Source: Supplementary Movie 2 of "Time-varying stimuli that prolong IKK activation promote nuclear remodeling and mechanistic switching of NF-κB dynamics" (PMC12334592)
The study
The authors grow human U2OS osteosarcoma cells in a two-inlet microfluidic chip, where a robotic gravity pump moves a cytokine-containing stream on and off the cells. They compare how different timings of IL-1 are relayed from receptor-level IKK assemblies to the transcription factor NF-κB in the same living cells.

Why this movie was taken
It shows the response to a single 6-minute pulse of IL-1 at 10 ng/mL, the reference for other pulse patterns. The cells are CRISPR-modified to carry two fusions at the endogenous loci. Left panel: EGFP-NEMO, the regulatory subunit of IKK; puncta are counted as a readout of receptor-associated assemblies. Right panel: mCherry-RelA, an NF-κB subunit; its nuclear intensity over time is measured. Both panels are greyscale and show the same field. 60x oil objective, one image every 4 min; the printed clock runs from 0 to 180 minutes. No scale bar. The exact time of the pulse on this clock is not stated.

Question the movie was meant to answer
How do the distributions of NEMO and RelA in the same cells behave over time around a single short IL-1 pulse?

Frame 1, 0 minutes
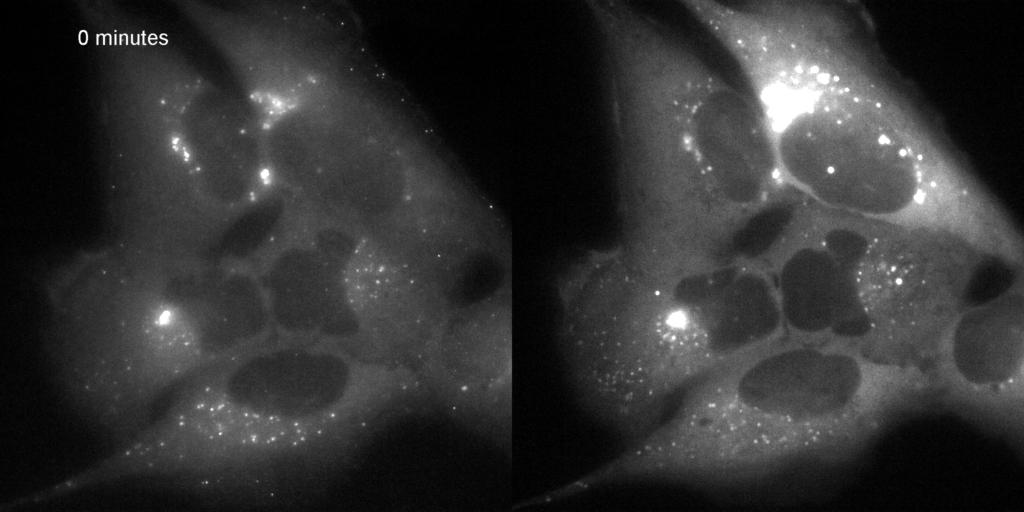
These osteosarcoma cells hold NF-κB in its resting, cytoplasmic state. RelA is excluded from the nuclei, which stand out as dark ovals and lobed shapes against brighter mCherry-RelA cytoplasm, and EGFP-NEMO is likewise mostly diffuse and cytoplasmic.

In other work, IκB proteins bind RelA dimers, mask their nuclear import signal and promote their export, so little RelA stays in the nucleus. When IL-1 binds its receptor, MyD88, IRAKs and TRAF6 assemble and build ubiquitin chains. NEMO binds these chains and concentrates IKK into puncta near the membrane. Active IKK then marks IκBα for degradation, freeing RelA to enter the nucleus, where it induces IκBα and A20, which shut the response down. The experiment asks how far a 6-minute exposure drives this relay, and how long each step outlasts the ligand.

The cells already contain bright spots, but most cluster beside nuclei and many appear in both channels, including the large mass in the upper RelA-bright cell. They are probably lysosomes or autofluorescent granules rather than IKK assemblies, so only new, dispersed NEMO spots would report receptor signalling. RelA level also differs between neighbours, so each cell is best judged against its own starting nucleus.

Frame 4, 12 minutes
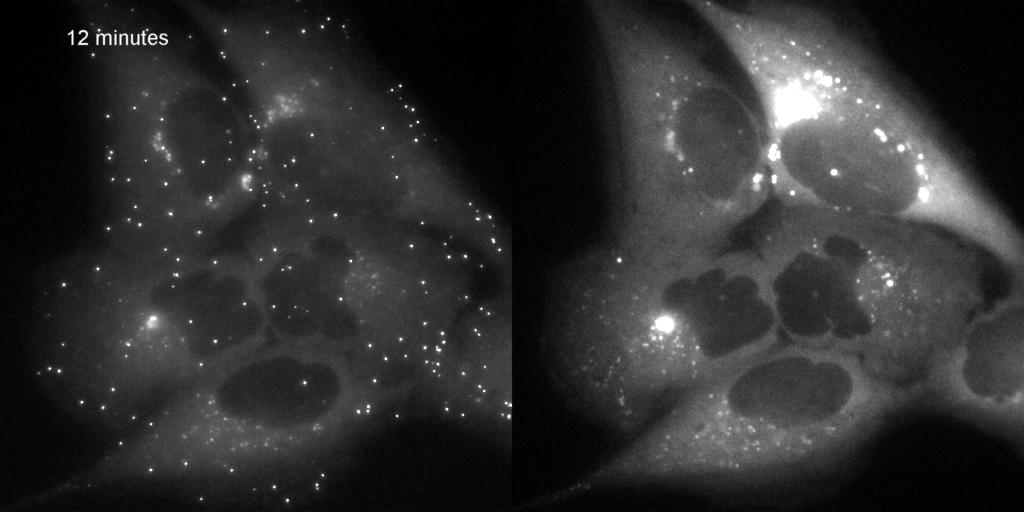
The cells have detected IL-1 and are gathering IKK at many separate signalling sites, while NF-κB downstream has barely moved. A few sharp new NEMO puncta appear by 8 minutes, mainly in the upper-left and left cells. By 12 minutes roughly a hundred have joined the few dozen NEMO-only spots already present, spread across every well-visible cell and out to the edges. They have no counterparts in the RelA channel, unlike the older perinuclear granules, which persist and look dimmer in the NEMO channel. Some puncta overlie nuclei, probably on the plasma membrane above or below them.

Such a steep rise probably reflects clustered receptors whose growing ubiquitin chains capture NEMO from the cytoplasm, each spot holding many molecules. In other cells, NEMO condensates appear within 5 minutes of IL-1β (PMC9402427), so IL-1 probably reached these cells within the preceding several minutes.

RelA remains largely excluded from nuclei, most plainly in the lobed ones. This lag fits the intervening steps: IKK must activate and enough IκBα must be phosphorylated and degraded before RelA can accumulate there.

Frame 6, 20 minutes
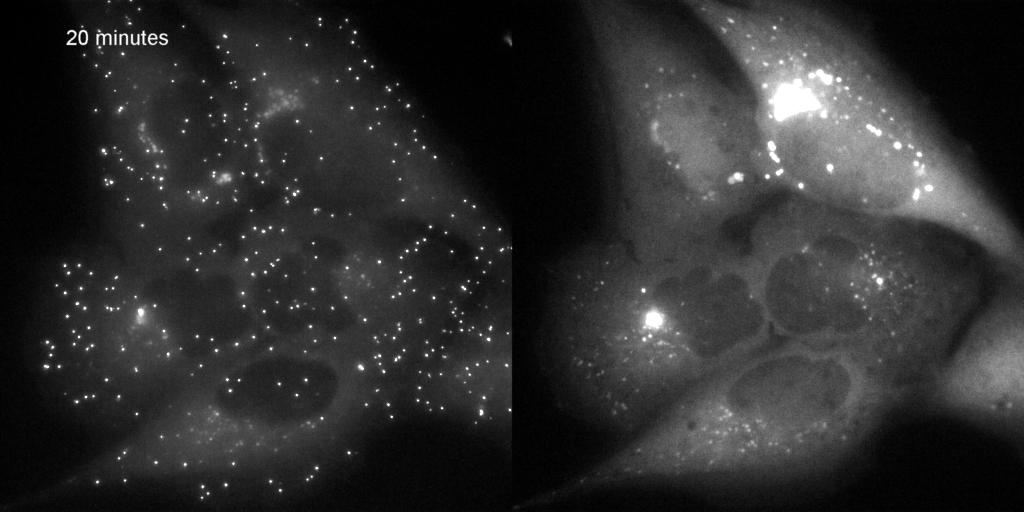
The signal has now passed through IKK to NF-κB, and RelA is entering the nuclei as receptor-level assemblies approach their maximum. RelA begins filling nuclei by 16 minutes. By 20 minutes the upper-left nucleus exceeds its cytoplasm and the cell at the right edge has lost its dark nucleus, while the upper-right nucleus is brightening but remains about a quarter below its RelA-rich cytoplasm. Cytoplasmic RelA fades in several cells, as expected if existing protein relocates. NEMO remains low in the lower oval nucleus as RelA rises there, so the envelope has not simply become leaky.

IκBα is probably being degraded fast enough to expose RelA's import signal, so import outpaces export. The lobed nuclei are still dark because they started lowest; the right one has already gained about half its resting signal, while the left one lags slightly.

Most new NEMO puncta form between 12 and 16 minutes, taking NEMO-only spots to about 240, and few are added by 20, when they stand near 260. If the 6-minute pulse has ended, bound receptors are probably sustaining these sites.

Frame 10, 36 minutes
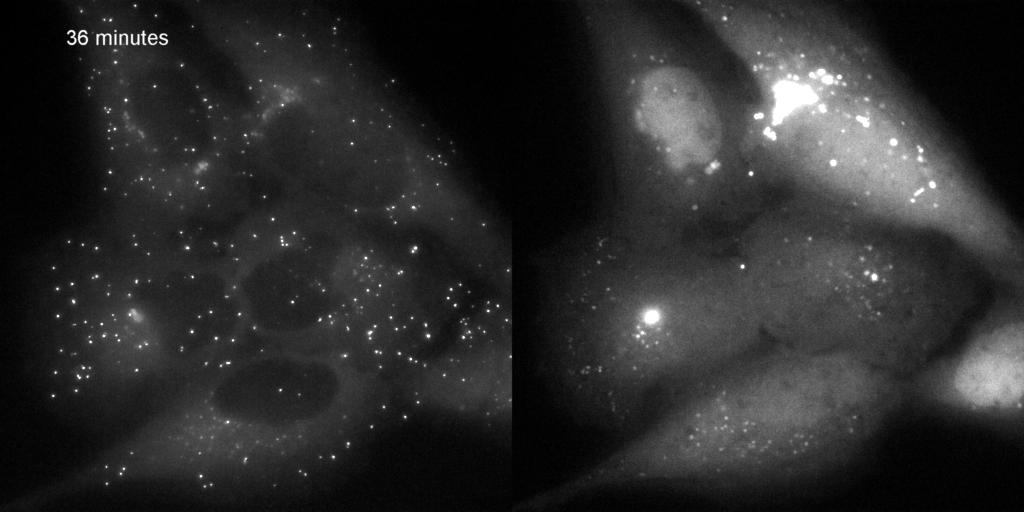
The two ends of the pathway have separated in time: receptor-level IKK assemblies are now being lost while RelA continues to build up in nuclei. NEMO puncta keep their numbers, near 260, through about 28 minutes although they already dim, then fall to about 220 by 36, the loss being most evident in the upper-right cell. They have dimmed by more than a quarter since 20 minutes, while NEMO signal overall drops only about a tenth, so bleaching alone is an unlikely cause. With no fresh ligand, new sites probably form too slowly to replace those lost through deubiquitination, disassembly or receptor internalisation.

RelA now strongly fills the upper-left and right-edge nuclei as their cytoplasm darkens, and the upper-right nucleus also outshines its surroundings. The lower nucleus and the lobed ones reach or slightly pass cytoplasmic level by 28–32 minutes, erasing their outlines. RelA can outlast the peak in puncta because IκBα must be resynthesised before export regains the upper hand.

Relative to its own start, nuclear RelA has risen about threefold at the right edge, twofold in the upper-left cell and 1.6- to 1.8-fold in the others, so the lobed nuclei have not responded unusually weakly; they began with less RelA.

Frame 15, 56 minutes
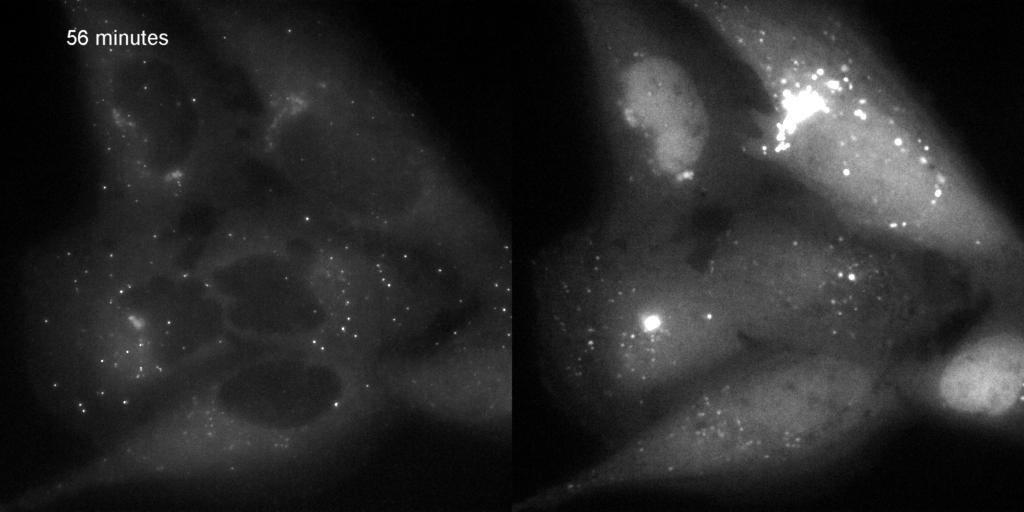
The cells have dismantled most of their receptor-level IKK assemblies, yet NF-κB remains in the nuclei. NEMO puncta fall steadily from about 220 at 36 minutes to about 90, in every cell, and the survivors are roughly half as bright. By 56 minutes the two upper cells keep only a scatter of faint spots besides their older perinuclear granules, while the left and right-centre cells hold about two dozen each. Gradual dimming suggests that sites shed NEMO as their ubiquitin chains are trimmed, though internalisation could contribute, and little visible replacement fits the absence of fresh IL-1.

Nuclear RelA crests at different times in neighbouring cells. The upper-left nucleus peaks at about 40 minutes and has already lost about 15% by 56, and the right-edge nucleus peaks at 40–44 and slips by less than a tenth; both remain far brighter than their cytoplasm. The lower nucleus crests near 44 and eases slightly. The upper-right and lobed nuclei creep up a little further and then hold, at or modestly above cytoplasmic level in the lobed pair.

Most cells are therefore near a balance of import and export, but in the upper-left cell newly made IκBα has probably already begun to favour export. RelA position reports earlier IKK activity as well as the assemblies still present.

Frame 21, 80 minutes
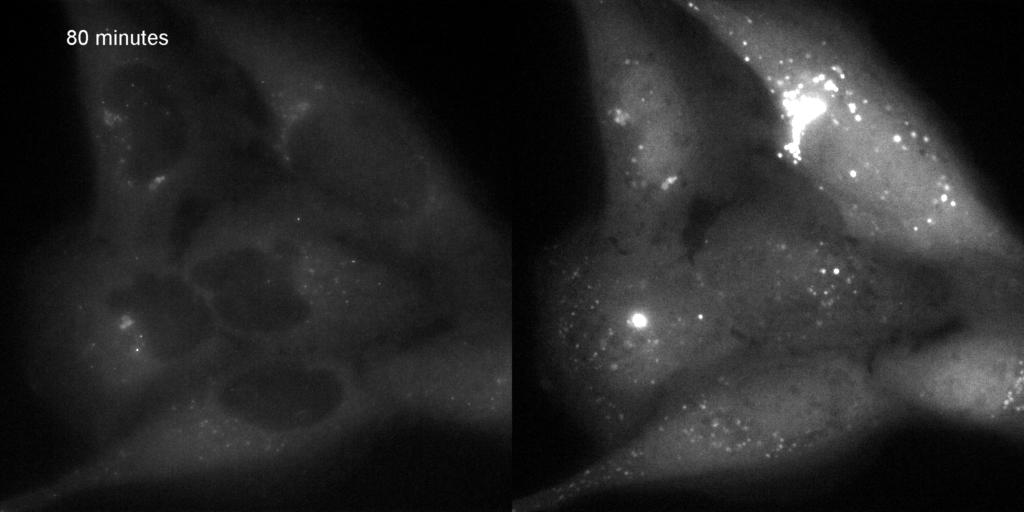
The cells are now switching the response off at its second level: RelA is leaving the nuclei, with receptor-level IKK assemblies nearly gone. The upper-left nucleus, already dimming, falls steadily and by 80 minutes is more than a third below its peak, though still brighter than its cytoplasm. The right-edge nucleus loses about a quarter of its signal over the same interval. The other four hold until about 60–64 minutes and then decline by roughly a tenth. Cytoplasmic RelA rises around the upper-left and right-edge nuclei, so RelA is being returned to the cytoplasm rather than simply degraded or bleached.

RelA in the nucleus has probably induced enough new IκBα, with too little IKK activity left to destroy it. In other work, this IκBα enters the nucleus, strips RelA from DNA and carries it out. The lag behind the fall in puncta fits the time needed for transcription and translation.

Only a handful of dispersed NEMO puncta remain, in the left and central cells, although the older perinuclear granules persist. Reset is incomplete: the lower and lobed nuclei still sit near cytoplasmic level, not dark as at rest.

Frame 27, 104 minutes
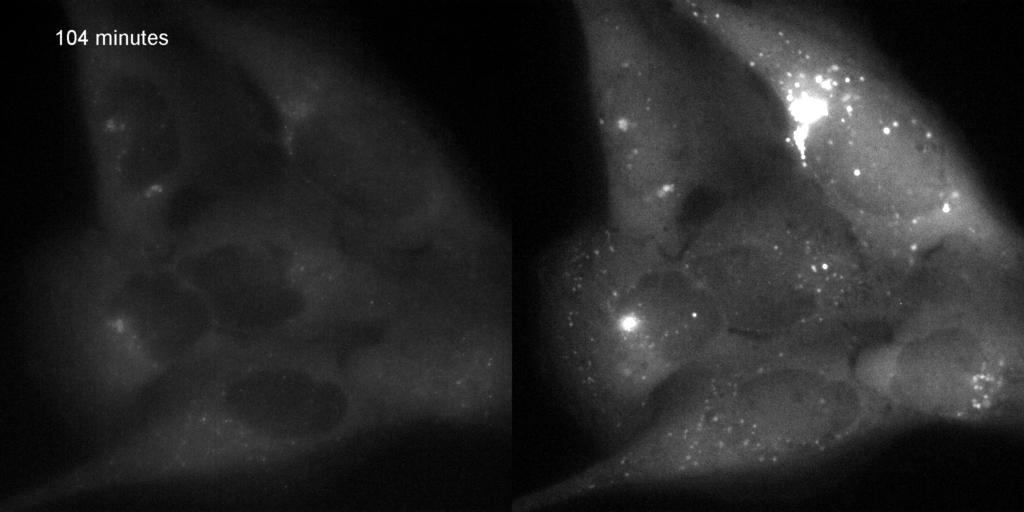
The cells are now pulling NF-κB back toward its resting, cytoplasmic distribution: export of RelA has overtaken import in every well-visible nucleus. The lobed nuclei become darker than their cytoplasm between about 84 and 100 minutes, the left one first, and the lower nucleus regains a faint dark outline. The right-edge nucleus crosses below its cytoplasm around 96–100 minutes. The upper-right nucleus follows at about 100–104, its lower margin reappearing as a shallow dark curve. The upper-left nucleus fades until it merges with its cytoplasm.

The order in which nuclei turn dark is not the order in which they empty. The upper-left nucleus loses half of its accumulated RelA by about 76 minutes and the right-edge and lower ones by about 90, but the lobed pair only by about 104, and the upper-right one has not yet reached that point. The lobed nuclei look clear early because their signal never stood far above the cytoplasm. Cells probably differ in how soon IκBα regains control.

Dispersed NEMO puncta are almost absent and no new wave forms. Most remaining spots are faint or resemble the older perinuclear granules, so little IKK activity probably remains to destroy newly made IκBα. A20 may help to keep IKK quiet, but neither protein is visible here.

Reset is still partial: nuclear outlines remain shallower than at the start, and the upper-left nucleus has not yet become dark.

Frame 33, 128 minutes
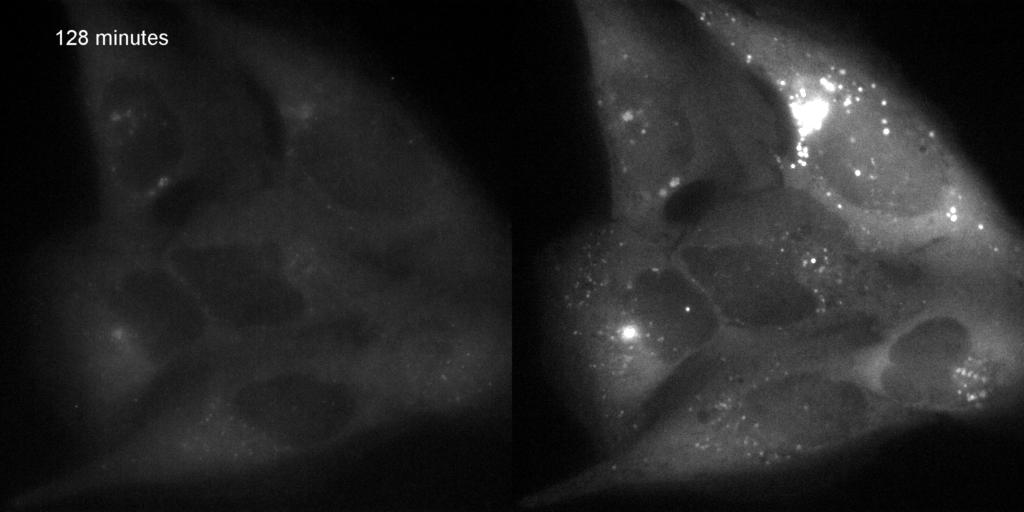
The cells have now returned most RelA to the cytoplasm, and nuclear exclusion is re-forming even in the strongest responders. The right-edge nucleus changes most: only slightly darker than its cytoplasm at 104 minutes, it is distinctly dark by 112–116 and darker still at 128, inside bright cytoplasm. Both lobed nuclei deepen steadily. The upper-left nucleus re-emerges as a faint dark oval by about 120–128 minutes. The upper-right nucleus, already just below its cytoplasm at 104, passes the midpoint of its decline near 120 and stands about a quarter below the surrounding rim by 128, the latest of the visible cells.

Resynthesised IκBα is probably now abundant enough to hold most RelA, so export dominates. Dispersed NEMO puncta stay scarce, with no new wave, so nothing visible upstream opposes this.

The lower nucleus, whose RelA rose least, remains only shallowly dark while the right-edge one has overtaken it. A smaller rise thus does not bring deeper exclusion; cells may differ in IκBα production or export rate, although cytoplasm overlying a nucleus can also mask its contrast.

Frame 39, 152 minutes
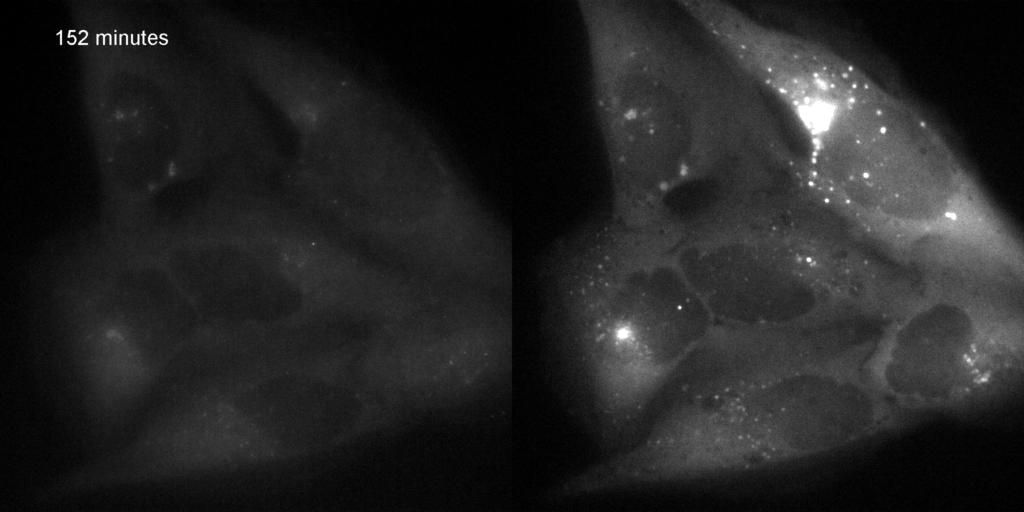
The cells are settling into a post-response state, with IκBα probably again holding most RelA in the cytoplasm and no second round of nuclear entry visible. Nuclear exclusion still deepens, but the change is now smaller and slower. The right-edge nucleus darkens mainly until about 136–140 minutes and then holds. The upper-left nucleus, once among the brightest, sharpens gradually into a dark oval, and the lower one gains a clearer dark outline. The lobed nuclei stay dark. The upper-right nucleus still dims by about a tenth and ends about a third below its RelA-rich cytoplasm, although that cell's changing shape and thickness affect the comparison.

Dispersed NEMO puncta do not return. Isolated faint spots come and go, and those in the right-edge cell lie among its older granules. In mouse fibroblasts under sustained TNF, most cells show repeated RelA entry with a median period of 2.2 hours (PMC2747007), as IκBα is degraded and remade. A second entry on that schedule would not yet be due here, but the absence of visible new IKK assemblies makes one unlikely, probably letting resynthesised IκBα persist so RelA stays outside.

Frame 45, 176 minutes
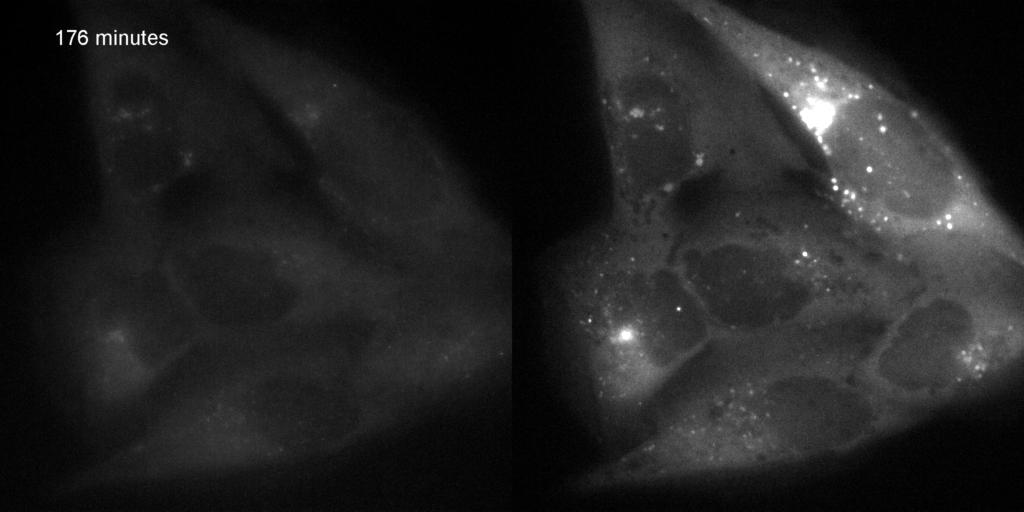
The cells hold their post-response state: RelA stays mostly cytoplasmic, and no second NF-κB wave is visible. The upper-left, lobed, lower and right-edge nuclei all remain darker than their cytoplasm. The upper-right nucleus has stopped clearing and sits about a third below its RelA-rich surroundings. Nuclear signal in the right-edge cell wavers by less than a tenth while its bright cytoplasmic rim softens, too little to separate renewed entry from changes in focus or cell shape. The upper-right, right lobed and right-edge nuclei settle slightly above their starting signal, so exclusion there may not be as tight as at rest.

Dispersed NEMO puncta remain nearly absent. The RelA-channel granules of the upper-right cell shift and regroup around its nucleus between frames yet persist as compact bodies, supporting my reading that they are vesicles such as lysosomes, not IKK assemblies. Small RelA-excluding spots also become more evident in the cytoplasm of the upper-left cell, probably vacuoles or droplets rather than part of this pathway.

The brief pulse thus produced one transient relay, with IKK assembly preceding and ending before nuclear RelA. Resynthesised IκBα probably maintains the restored exclusion, but resting localisation does not show that the cells have regained full sensitivity to IL-1.

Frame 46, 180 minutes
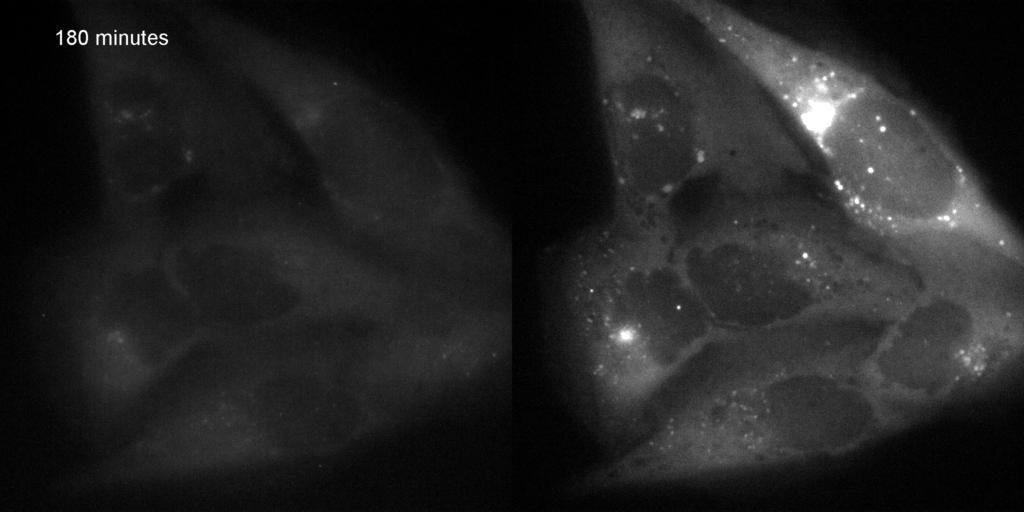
The cells end the movie with the response still switched off: RelA stays mostly cytoplasmic, and no new IKK assemblies form. The lobed, upper-left, lower and right-edge nuclei remain darker than their surroundings, and only isolated faint NEMO spots appear away from the older granules. The upper-right nucleus is still just modestly below its RelA-rich cytoplasm, with no further clearance distinguishable over these four minutes.

Import and export have probably settled into balance under resynthesised IκBα, with too little IKK activity left to disturb it. This does not require RelA to stop shuttling, since a steady distribution can hide continued exchange.

Granules along the upper-right cell's nuclear edge regroup again, while those beside the right-edge nucleus stay clustered. Such movement is compatible with vesicle traffic and does not signal renewed IL-1 signalling.

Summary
In resting cells, IκB proteins keep RelA cytoplasmic. IL-1 receptors recruit NEMO and IKK into assemblies, IKK triggers IκBα destruction, and RelA enters the nucleus, where it induces new IκBα. These intermediates come from other work; the movie shows only NEMO and RelA.

At 0 minutes RelA was excluded from nuclei and NEMO was mostly diffuse. A few dispersed NEMO puncta appeared by 8 minutes. NEMO-only spots, including a few dozen present at the start, reached about 150 by 12 minutes and 260 from 20 to 28, then fell to about 90 by 56 and 15 by 80. RelA began entering nuclei at about 16 minutes and kept accumulating while puncta were already falling. It crested at 40–44 minutes in the upper-left, right-edge and lower nuclei and held to about 60–64 in the others. The upper-left nucleus was losing RelA by 52–56 minutes and every visible one by about 72. Nuclei then dropped below their cytoplasm one after another, mostly between 84 and 128 minutes, probably through resynthesised IκBα. Neither new puncta nor a second RelA wave was visible by 180 minutes. A short exposure thus produced one transient relay, with nuclear RelA outlasting the visible assemblies.

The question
Around the pulse, NEMO moves from diffuse cytoplasm into puncta and the puncta disappear, while RelA makes one slower excursion into the nucleus and returns. The movie answers this clearly for the order of events. Frames at 8–28 minutes show puncta rising before and during RelA entry; 36–56 show puncta falling while most RelA stays nuclear; 52–152 show RelA leaving; 152–180 show no second wave.

It answers only partly in quantity. Delays from ligand arrival cannot be measured because the pulse time is not stated, only six nuclei are well visible, and cell overlap, focus and NEMO-channel dimming affect intensities. Cycles reported under sustained TNF have a median period of 2.2 hours (PMC2747007), so the recording stops about when a second peak would be due. It contains no other pulse pattern for comparison.

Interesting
1. Puncta number did not obviously predict RelA entry across cells. At 24 minutes the lower cell showed about 25 puncta and the right-centre cell about 65, yet nuclear RelA rose a similar 1.7- and 2-fold. The right-edge cell rose about 3-fold with few visible puncta, but is partly outside the field. Cells may differ in IκB or RelA abundance, or in IKK activity per punctum. Low to moderate confidence, given few cells and uncertain boundaries. Test by tracking integrated puncta intensity per cell, then staining IκBα and RelA.

2. Clearance did not follow response strength. The upper-left nucleus, a strong responder, lost half its accumulated RelA by about 76 minutes, the right-edge and lower ones by about 90, the lobed pair by about 104 and the upper-right one by about 120. IκBα production or export may vary. Moderate confidence in the order, low in the cause, because cell shape and thickness change. Test with confocal imaging and an IκBα transcription reporter, or by blocking export with leptomycin B.

3. Perinuclear granules persist and regroup, more prominent in the RelA channel. They may be lysosomes retaining mCherry, which resists acid quenching (PMC3931630), or autofluorescent material. Moderate confidence that they are vesicles, low about contents. Test with LysoTracker and unlabelled parental cells.

